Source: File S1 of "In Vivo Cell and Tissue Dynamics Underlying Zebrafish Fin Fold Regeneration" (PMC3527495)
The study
The authors cut off the end of the fin fold of living, anaesthetised zebrafish larvae 2 days after fertilization, and use time-lapse confocal imaging of fluorescent markers to follow how the epidermis and mesenchymal cells behave while the fin fold regenerates. The fin fold is a thin appendage with epidermis on both sides of a middle layer of mesenchyme.

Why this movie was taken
It is part of the description of the wound healing phase, using live cytoskeleton markers. A wild-type (AB) embryo was injected at the one-cell stage with Utrophin-GFP mRNA, which reports actin (grey, single panel). The fin fold was amputated with a scalpel about 5 min before imaging. Anterior is to the left, so the cut end faces right. Frames are z-stack maximum projections (20× objective), one per minute; the printed clock runs from 5 to 59 min after amputation. Scale bar 50 µm.

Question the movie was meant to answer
How are actin and the shape of the fin fold tissue arranged after amputation, and do they change over the first hour?

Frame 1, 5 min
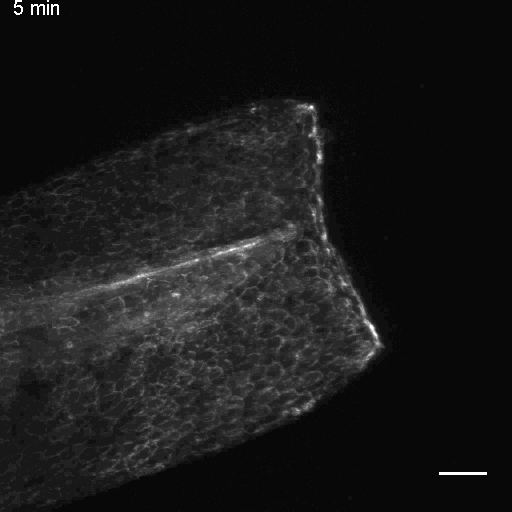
The larval fin fold is two epidermal sheets, each with a superficial and a basal layer at this age, pressed around a thin core of matrix and mesenchymal cells. The epidermis normally seals the fin from the surrounding water, with cortical actin and junctions holding neighbouring cells together under tension. Utrophin-GFP binds filamentous actin, so it outlines these cells as a mesh; the projection superimposes both sides of the fin. The strongly labelled axial rod, ending just short of the cut, is probably the notochord tip and adjacent axial tissue.

Amputation has opened the distal margin, and the experiment asks how the actin and tissue shape respond as the sheets close over the exposed core. By 5 min, the wound-edge cells already carry concentrated F-actin along nearly the whole cut, strongest toward the dorsal and ventral corners and split into two strands in places. Those strands could be the edges of the two epidermal sheets, or the margin and the next row of junctions. The stump margin bows inward between its corners, which would fit a contracting actin cable, as in other embryonic wounds. However, the scalpel's path or tissue recoil could give the same shape, and one frame cannot show contraction.

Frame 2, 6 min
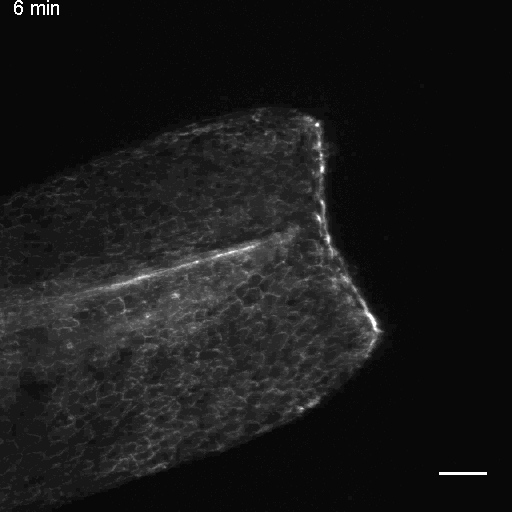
The wound margin is shortening, drawing the dorsal and ventral corners of the stump together. In one minute the corners close by roughly 35 µm, about an eighth of the cut's width, while the notochord tip shifts only 3-4 µm ventrally. The epidermis is also sliding toward the cut: close to the wound, both dorsal and ventral tissue moves about 4 µm distally while the axial rod does not, and the middle of the edge advances about 3 µm.

Two processes could therefore be acting together. In older larvae, the superficial layer contracts around such wounds as a purse string while basal cells migrate toward them (PMC7721437). Here, myosin II probably slides the marginal actin filaments and junctions pass that pull from cell to cell. The F-actin at the edge looks more condensed, and the paired strands lie closer together in places. Many epidermal cells behind the ventral cut now look narrower dorsoventrally, as expected if they are squeezed, though a change in the layer sampled could contribute. Elastic relaxation or out-of-plane curling could also bring the corners together and carry the sheet distally, and neither myosin nor single layers are resolved here.

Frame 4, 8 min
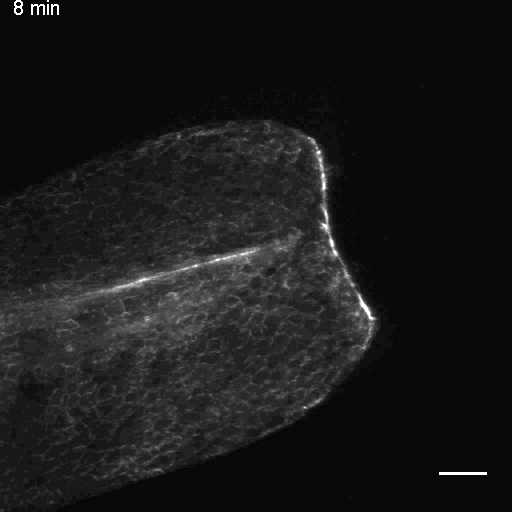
The wound margin keeps contracting, but more slowly than in the first minute. An actin-rich spot near the dorsal corner and the ventral corner come about 40 µm closer in two minutes, roughly a fifth of their separation. The dorsal end travels farther, but the notochord tip also shifts about 6 µm ventrally; relative to it, both ends converge by about 20 µm, so the imbalance is largely the stump tilting. The slowing could mean that compressed tissue is resisting the cable, or that elastic recoil is running out.

The epidermis is still sliding over the core. Tissue near the cut moves another 2-3.5 µm distally, less per minute than before, and the middle of the edge advances about 4 µm while the axial rod does not follow. This fits a brief migration of basal cells toward the wound, or a sheet being pulled by its contracting margin.

The marginal F-actin is consolidating: the paired strands merge along most of the edge into one more continuous line, leaving a short fork near the notochord tip. Probably the two epidermal sheets are bringing their edges together over the core, though a projection cannot prove that they have joined. The dorsal corner rounds off and the dorsal fin outline bends inward, so distal epidermis must be compressed, folded or tilted to fit the shorter margin.

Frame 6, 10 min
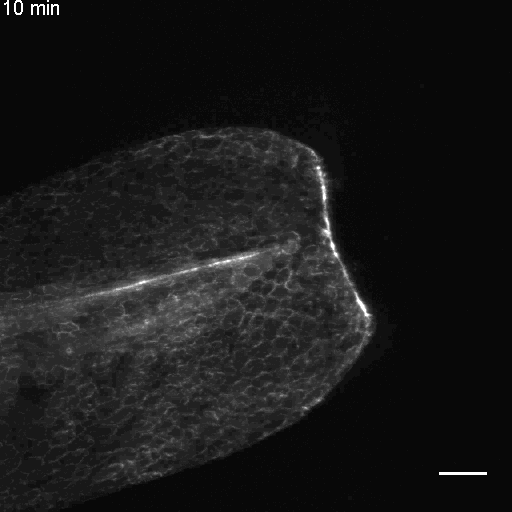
The wound-edge cable is still shortening, at roughly half its earlier pace: the dorsal actin spot and the ventral corner come about 20 µm closer in two minutes, to around 160 µm apart. The stretches dorsal and ventral to the small fork of actin each lose about a tenth of their length, so contraction appears spread along the margin. That fits many marginal cells pulling in series, although evenly relaxing or curling tissue could look similar.

The dorsal side again moves most, and its shoulder slopes further inward. The axial rod also shifts a few micrometres ventrally, so part of this movement is the stump tilting. The ventral corner loses its point as flank epidermis curves around the cable's end.

Below the notochord tip, epidermal cells now show crisp, rounded polygonal outlines. They could be reinforcing cortical actin as they are crowded, but tissue moving into better focus is at least as likely.

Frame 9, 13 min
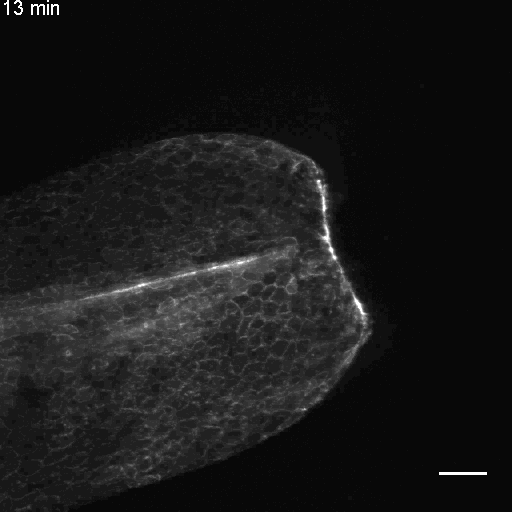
The wound-edge cable is still contracting, but its pace has roughly halved again: the dorsal actin spot and the ventral corner come about 15 µm closer in three minutes, to just under 150 µm apart. Shortening remains even, with the stretches dorsal and ventral to the actin fork each losing close to a tenth of their length, as expected if tension is shared along the margin. The edge no longer advances distally and the nearby epidermis has almost stopped sliding, so the early movement toward the wound has ended. Slowing of the cable would fit rising resistance from compressed tissue or fading elastic recoil.

The ventral stretch looks fainter and fuzzier midway but stays bright at its corner, so marginal F-actin may be redistributing there, or the edge may be tilting.

The flank tissue accommodates the shorter margin. Dorsal epidermis now rounds over the end of the cable, and a short actin-rich streak just inside that corner is probably a crease. Streaks between the notochord tip and the cut could also be puckers. The sharp polygonal cells persist across a wider patch below the axis, without showing obvious rearrangement.

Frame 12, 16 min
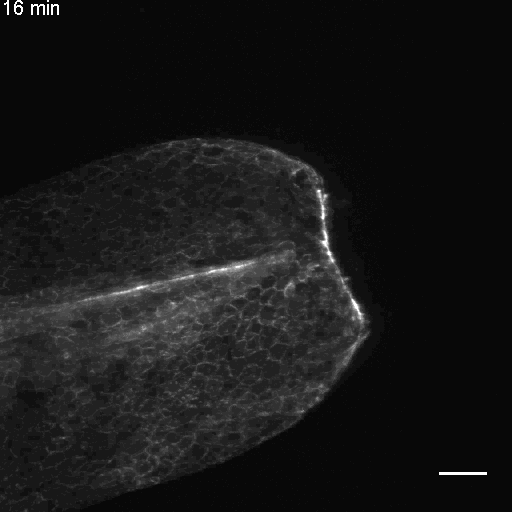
The wound margin is still shortening, but its pace has roughly halved again: the dorsal actin spot and ventral corner come about 5-8 µm closer in three minutes, at 2-3 µm per minute, to around 140 µm apart. The notochord tip moves about 4 µm ventrally and 2 µm proximally along with the cut edge, so much of the visible displacement is the whole stump tilting and drawing back. Cable tension may be approaching balance with the resistance of compressed tissue, although fading elastic recoil would slow in the same way.

F-actin remains concentrated along the margin despite this slowdown, suggesting that the cable persists as a structural edge. Its ventral stretch, previously fuzzy midway, is now a thinner, more continuous line, so the earlier fading was probably not lasting loss of actin.

Small Utrophin-GFP-positive spurs project outward near the dorsal end and midway along the ventral stretch, persisting over successive minutes. They could be protrusions from marginal cells, puckered membrane or damaged cells being squeezed out. At the dorsal corner, the suspected crease now borders a dark, rounded pocket, consistent with folding or a rounded cell.

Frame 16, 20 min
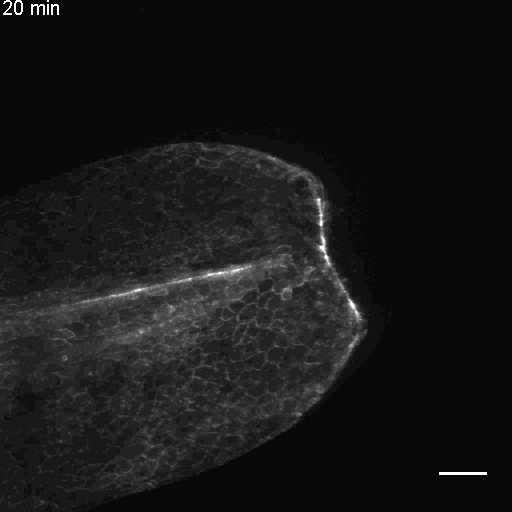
The wound-edge cable is still creeping shorter: its dorsal actin spot and the ventral corner come about 10 µm closer over four minutes, at a steady 2-3 µm per minute. The stretches on either side of the fork both shorten by about 7-8%, again fitting tension shared along the margin, although slow viscoelastic relaxation remains possible. The dorsal half and notochord tip move ventrally while the ventral corner stays nearly still dorsoventrally, so the stump is also bending. The middle of the cut and the notochord tip draw back proximally together by about 3 µm.

At the dorsal shoulder, the actin-rich streak lengthens into a band arching over the dark pocket, and faint tissue lies distal to the cable. Compressed epidermis is probably folding or bulging over the cable's end. The outward spurs become less distinct, which argues against sustained protrusive crawling there.

Just ventral to the notochord tip, one strongly labelled cell changes from a crescent to a compact, round outline. It already looked compact, with a bright cap, at 13 min, so it may be changing shape back and forth or turning in the projection rather than rounding once. It could be a stressed or crowded cell, or a migratory one, but Utrophin-GFP cannot identify it.

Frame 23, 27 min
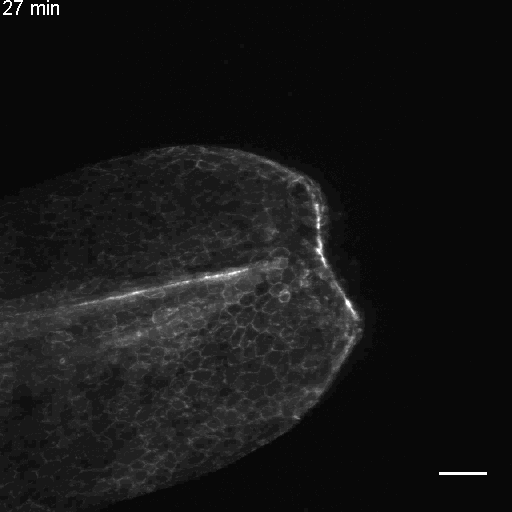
The wound-edge cable has slowed to near a plateau without being dismantled. Its dorsal actin spot and the ventral corner come only about 6 µm closer in seven minutes, under 1 µm per minute, and the stretches on either side of the fork each lose roughly 4%. The notochord tip and dorsal flank shift ventrally by about as much, so part of the motion is still stump drift. F-actin stays concentrated along the margin, suggesting that tension is now mostly held against compressed tissue, although exhausted elastic recoil remains possible.

Faint, rounded outlines become clearer distal to the cable, especially along its dorsal stretch. Epidermal cells are probably bulging past it, so the cable may no longer be the outermost edge; extruded cells could look similar.

The round cell below the notochord tip now shows an actin-rich cortex around a dark interior. It moves only with its neighbours, which argues against active migration. Nearby, actin-rich material gathers into an irregular clump, possibly damaged or mesenchymal cells.

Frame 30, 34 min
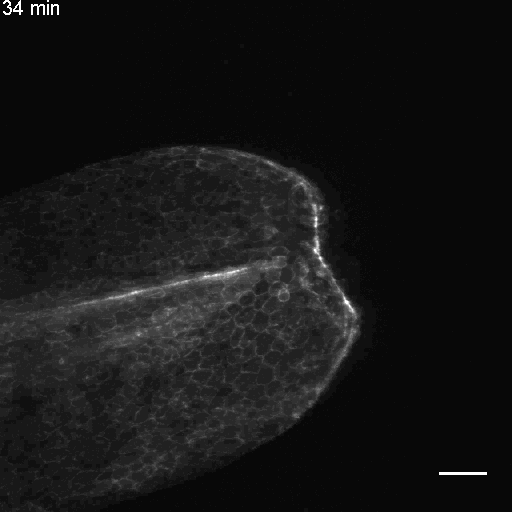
The wound-edge cable is holding the contracted margin, with at most slow further shortening. The dorsal actin spot and the ventral corner come about 6 µm closer in seven minutes, to roughly 120 µm apart, but the bright F-actin just inside that corner approaches by only 1-2 µm. Most of the change is therefore at the extreme ventral end, which may be rounding or tilting rather than pulling the whole cable shorter. The cut edge shifts about 3 µm proximally while the notochord tip moves only about 1 µm, so the core is not being covered by the edge sweeping distally. F-actin persists along the margin, although its dorsal half looks slightly thinner, suggesting sustained tension or a stiff remnant of the earlier contraction.

The remaining change is mostly in the compressed tissue. Faint actin-rich lines now run from the clump near the notochord tip toward the ventral corner, probably creases or stretched cell borders drawn toward the cable's end. The dark dorsal pocket gains a clearer rounded outline, which favours a swollen or rounded cell over a simple fold. The round cell below the notochord keeps its actin-rich cortex and its neighbours, again without migrating.

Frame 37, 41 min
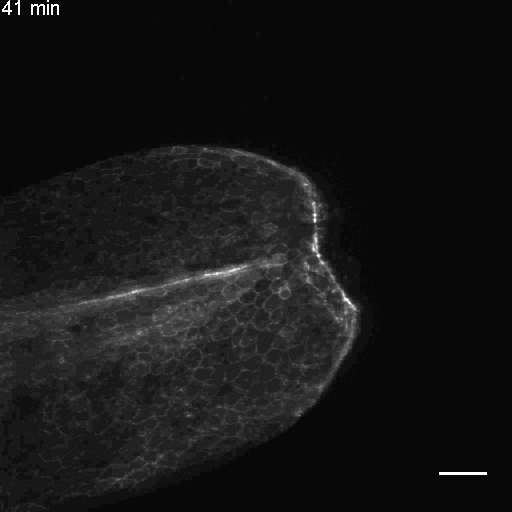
The wound-edge cable has reached a plateau while keeping its F-actin. Its dorsal spot and ventral corner come at most about 2 µm closer in seven minutes, to around 118 µm apart, and neither the dorsal nor the ventral stretch shortens by more than the measurement can resolve. The ventral drift of the stump has reversed: the notochord tip, the round cell below it and both cable ends now move 2-4 µm dorsally. Tension and tissue resistance may be balanced, though a stiff, passive edge would look the same, and the return drift could be elastic relaxation of the bent stump.

Cells beside the cable are still reorganising. Ventrally, the irregular clump and faint lines resolve into a beaded actin-rich line running toward the ventral corner, with small compartments between it and the cable. These are probably crowded cells or puckered membrane, and better focus may contribute. Dorsally, rounded outlines past the cable become clearer, supporting bulging epidermis. The dark pocket loses its outline early in the interval; the fold or cell there may have flattened, been extruded or left the sampled depth. The round cell below the notochord tip stays beside its neighbours.

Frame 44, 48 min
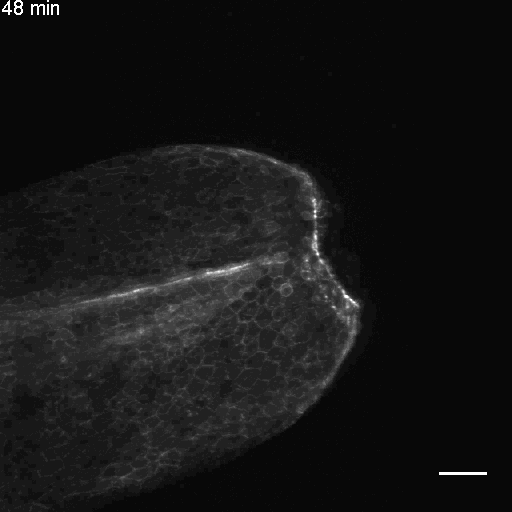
The wound-edge cable has stopped shortening, and its dorsal stretch is starting to relax. Actin beads along it move dorsally in a graded way, most near the dorsal end and least near the fork, so that stretch regains about 3 µm, roughly 6%. The dorsal spot and ventral corner still stay close to 119 µm apart because both ends, and to a lesser extent the notochord tip, shift dorsally by 2-4 µm. Graded spreading is not simple sample drift; tension in the dorsal cable may be falling, or compressed tissue may be pushing it back out. The margin as a whole stays short and F-actin-rich.

Just inside the ventral stretch, the beaded actin-rich line progressively breaks into separate bright puncta and small loops between the clump and the ventral corner. Crowded cells there may be concentrating F-actin at shared vertices or membrane puckers; fragmenting damaged cells or a change in sampled depth could look similar. Dorsally, the cable looks like a row of beads, perhaps marking successive cell junctions, and the rounded outlines beyond it persist, so the bulged epidermis is neither retracting nor spreading obviously. The round cell below the notochord tip still moves only with its neighbours.

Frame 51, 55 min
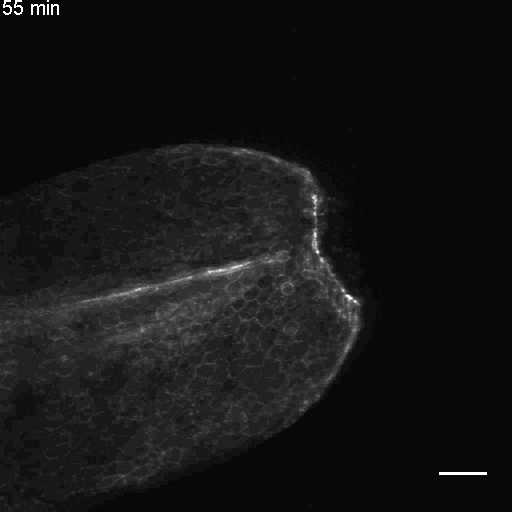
The wound-edge cable remains short, but its dorsal stretch keeps relaxing. Its beads again spread dorsally in a graded way, adding about 3 µm, or another 6%, while the notochord tip and the round cell below it shift dorsally by only about 1 µm. The dorsal spot and ventral corner are now 2-3 µm farther apart than at 41 min. Contraction is therefore no longer winning dorsally: tension may be falling there, or compressed tissue may be pushing back. F-actin nevertheless remains concentrated and beaded along the margin, so the cable is loosening without being dismantled.

Inside the ventral stretch, most of the bright puncta and loops give way around 51 min to a finer mesh of cell borders. Crowded cells may be dispersing F-actin from vertices or puckers, or damaged cells may have been shed. However, polygonal cells near the notochord tip sharpen at the same time, so a change in sampled depth is at least as likely. Some rounded outlines persist beyond the dorsal cable, without visible spreading.

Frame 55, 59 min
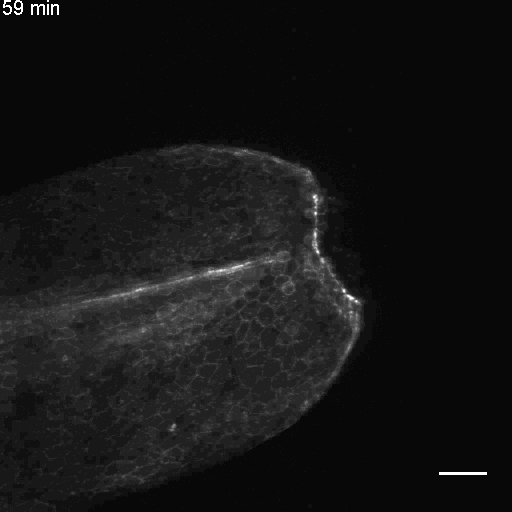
The wound-edge cable ends the hour still short: its dorsal spot and ventral corner remain close to 120 µm apart, with F-actin beaded along the margin. Neither the cable nor the notochord tip moves appreciably, so the slow dorsal relaxation of the previous quarter hour has paused. Overall, the margin shortened rapidly in the first minutes, slowed to a plateau by about 41 min, and then gave back a few micrometres along its dorsal stretch. That fits an actomyosin purse string reaching balance with compressed tissue and then easing slightly, although fading elastic recoil and a stiffened edge remain possible without myosin imaging or laser cuts.

In the ventral fin, over 200 µm from the cut, a compact actin-rich spot appears within one minute, at 56 min, and stays put while changing brightness and shape. One epidermal cell may be constricting or being extruded, or a small motile cell may have arrived; attached debris is also possible. The round cell below the notochord tip stays beside a similarly rounded neighbour, again without migrating.

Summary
The larval fin fold is two epidermal sheets around a thin mesenchymal core, and amputation leaves the distal margin open. By 5 min, marginal cells already carry concentrated F-actin along nearly the whole cut, partly as two strands. These strands merge into one line by 8-10 min while the margin shortens steeply. Its ends go from about 260 µm apart at 5 min to 160 µm at 10 min, 130 µm at 20 min and about 119 µm at 41 min. Shortening is shared evenly along the cable. The dorsal end travels farther, but relative to the notochord tip both ends converge by similar amounts, so much of that asymmetry is stump tilting.

The likely mechanism is an actomyosin purse string pulling through cell junctions until compressed tissue balances it, although elastic recoil could contribute. A second movement overlaps with it: from 5 to about 10 min, epidermis near the cut slides distally by roughly 6-8 µm past a core that does not follow, and the middle of the edge advances about 8 µm. Basal-cell migration toward the wound, known in older larvae (PMC7721437), or pulling by the cable could cause this. The edge then draws back with the stump until about 41 min. The flanks round inward, and epidermis appears to fold or bulge around the cable.

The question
The movie answers the descriptive question clearly. F-actin is concentrated at the wound margin by 5 min, condenses into a mostly single line by 10 min, and remains there at 59 min, more beaded and somewhat dimmer, as is the surrounding tissue. Over the same hour, the margin shortens by slightly more than half, and the broad stump with angular corners becomes rounded, with a shallow notch. The 5, 10 and 20 min frames show most of this change. After 41 min the ends stay nearly fixed, but the dorsal stretch lengthens again by about 5 µm.

It answers the cause only partly. Cable assembly before 5 min was missed, myosin and tension are not reported, and a projection cannot show whether the two sheets have sealed or which layer slides. In the study's separate myosin-reporter movie, myosin also lines the margin at 5 min, which supports but does not prove active contraction here.

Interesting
1. The margin stops shortening with its ends about 119 µm apart, then relaxes slightly while keeping its F-actin. Falling tension, or compressed tissue pushing back, could explain this. In the myosin-reporter larva the margin also shortens and is longer again by 3 h, so the plateau may be a turning point. I am confident of the small dorsal lengthening, not its cause. Laser cuts at 10 and 50 min, with acute myosin inhibition, would help.

2. Faint, rounded outlines lie distal to the cable, especially dorsally, and become clear by 27 min. Epidermis may bulge past the cable and form a new outer edge, or cells may be extruded. A faint bump is attached beside the dorsal cut from the first frame, so some of this material could be cells damaged by the scalpel. Mosaic membrane labelling in basal and superficial cells, with optical cross-sections and a death marker, would test this.

3. A cell below the notochord tip looks compact at 13 min, crescent-shaped at 16 min and round from 20 min, and stays beside its neighbours with an actin-rich cortex. It could be stressed epidermis, a mesenchymal cell or a notochord-derived cell; I am unsure which, and changing depth may contribute. Lineage reporters, a viability dye and uncut controls would help.

